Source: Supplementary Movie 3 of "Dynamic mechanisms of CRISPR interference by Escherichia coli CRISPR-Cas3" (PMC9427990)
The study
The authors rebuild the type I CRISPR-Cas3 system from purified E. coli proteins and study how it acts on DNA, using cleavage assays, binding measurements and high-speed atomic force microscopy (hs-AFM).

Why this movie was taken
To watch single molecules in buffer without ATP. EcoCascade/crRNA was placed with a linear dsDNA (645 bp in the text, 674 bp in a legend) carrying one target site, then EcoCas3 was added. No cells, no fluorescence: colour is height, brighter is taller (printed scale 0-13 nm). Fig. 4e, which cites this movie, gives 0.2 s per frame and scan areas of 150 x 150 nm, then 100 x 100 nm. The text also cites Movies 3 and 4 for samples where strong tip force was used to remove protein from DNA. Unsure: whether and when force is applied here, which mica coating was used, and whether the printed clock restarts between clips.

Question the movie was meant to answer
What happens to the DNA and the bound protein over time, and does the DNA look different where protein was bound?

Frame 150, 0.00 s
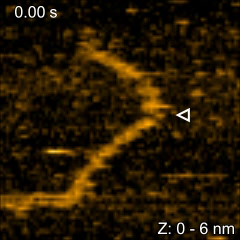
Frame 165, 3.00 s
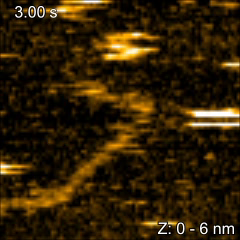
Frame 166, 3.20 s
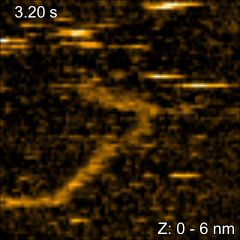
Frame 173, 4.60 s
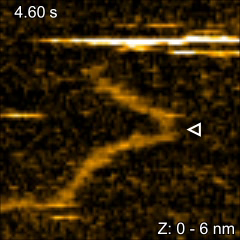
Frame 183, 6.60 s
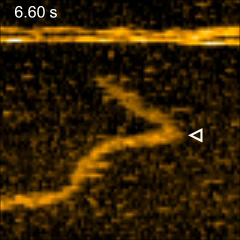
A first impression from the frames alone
The hinge changes character after one near-complete opening: mostly obtuse before, persistently acute afterwards. Seen: after the hairpin releases at 13.4 s, the former target stays mostly at 90-150 degrees for the rest of the wide clip, and is still near 100 degrees at 0.00 s of the zoom. It opens almost straight at 2.2-2.4 s, is refolded by 2.8 s, and then stays mostly at 45-75 degrees to 9.00 s. The two-cornered form is also seen mainly after this opening. Established: a simple nick keeps base stacking and often stays fairly straight, while a gap or bubble is much softer. Inference: the swing may have converted a stacked nick into an unstacked, gapped or melted site, so damage left by Cascade-Cas3 could have at least two mechanical states. The smaller scan, which raises tip passes per area, or a new mica contact could also explain the change.

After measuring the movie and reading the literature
Bent DNA site tightens after one swing
In one DNA molecule, the free arm swung straight and snapped back once, and its bend then stayed about 29 degrees tighter for 6 seconds, but the same site had folded even more sharply before, so the movie does not show that the damage itself changed.

The tests that would decide the proposed cause cannot be run here: engineered nicks and gaps, known tip force, and many molecules. Everything below rests on one swing in one molecule, absent from the two other movies opened.

Protein leaves one DNA, whose free arm then bends about a marked corner. The first reader proposed that one near-complete opening in the zoomed clip left the corner lastingly tighter, perhaps by turning a stacked nick into a gap or melted site.

The tightening is seen. In 44 of 46 zoom frames traced, the angle was 98 +/- 9 deg before (10 frames), 175-178 deg while open (2) and 69 +/- 6 deg afterwards (32), without overlap. A search over all splits places the change at the swing.

The one-way story fails. Just after the protein left, the same site was a hairpin of roughly 4-32 deg (3 frames measured by hand), sharper than anything later. It then opened to about 129 deg, with the caveat that some wide-clip bends lie near the tip. The largest frame-to-frame jump in the zoom precedes the opening. Two-cornered shapes also come earlier.

The simplest reading is that a site already soft swung open and its arm settled elsewhere. Mainly the free arm turned, with small shifts elsewhere, and corner brightness did not change at the swing, though it was low in 40 of 44 frames. The support was a bilayer made to leave DNA mobile. That surface holding fixed the new angle is inference.

Several measurements weaken this reading. The frame before the swing is the most streaked, but three other strongly streaked frames brought no swing, so a tip trigger is only possible. A neighbouring unmarked arm gained a lasting bend (19 of 19 frames tighter than all 9 earlier ones), but the bend wandered and at a fixed point the ranges overlap. DNA without Cas3 in Movie 1 never bent below 113 deg in 14 frames, so the marked site does look softer than intact DNA. That softness was present before the swing, so it does not favour a conversion.

The paper shows one zoom still and identifies nicks by height; the authors said angle could not identify a nick. The nearest work opened describes gapped DNA that stacks, unstacks and then bends almost freely; nicked DNA alone is nearly straight. What remains new is a single lasting shift in angle. Two mechanical damage states are not shown.

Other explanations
(1) Constant free hinge, irregularly swinging, no surface hold needed (about 20%). For: angles range from 4 to 178 deg. Against: narrow spread (6-9 deg s.d.) for seconds.
(2) Stacked nick converted to unstacked, gapped or melted site at the swing (about 10%). For: the change point falls at the swing; intact DNA in Movie 1 never bent below 113 deg in 14 frames; nicked DNA without protein is nearly straight; strong bends are costly for a nick but easy once unstacked. Against: the earlier hairpin needs the same softness before the swing; no brightness change. These points support a soft site throughout, not a conversion.
(3) Smaller scan area (about 5%): could bear on the drop at 0.2-0.4 s; cannot by itself time the later step, which falls within one scan size.
(4) Tracing or a shift in bend position (about 5%): edge-to-corner contour is 3.7 nm shorter afterwards, but tightening is seen for every arm length from 8 to 20 nm.

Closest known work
PMC6846080 (passages opened), nearest: 1-nt gapped DNA moves between stacked and unstacked forms and, once unstacked, acts as a hinge over a nearly flat range of bends. Same: one defect visits nearly straight and strongly bent states. Differs: FRET and simulation in solution, no Cascade-Cas3. Left as new: only one observed swing with a lasting 29-deg shift at a Cascade-Cas3 site on a bilayer.
PMC9630430 (passages opened): nicked DNA alone averages 176 +/- 24 deg, kinked by PARP-1 fingers.
PMC8233940 (passages opened): theory of stiff arms at a hinge; free-end positions can be bimodal under certain conditions.
PMC7496922 (passages opened): HS-AFM tips can disturb streptavidin-biotin binding even in gentle scanning; not about DNA bends.
PMC4267637 (abstract only): intact DNA bends as a worm-like chain beyond 7 nm.

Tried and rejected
'Artefact' as the verdict (my first version): withdrawn, because only 1 of 4 strongly streaked frames came with an opening and force is unknown. The neighbouring arm as a decisive control: withdrawn, because its bend wanders along the DNA and fixed-point ranges overlap. Its jump as following a streaked frame: not supported (0-5 rows). Movie 1 bare DNA as a case of similar tightening: came out against, 0 of 14 frames below 113 deg, though its 200-nm scan smooths angles. Brightness as a sign of a new gap: no change. Rank-test p as proof of a state change: rejected, frames are correlated and n=1. The visible free arm (about 32 nm) is shorter than 219 bp (about 74 nm at 0.34 nm/bp), so the tip may be poorly imaged or the corner may not be exactly the target.

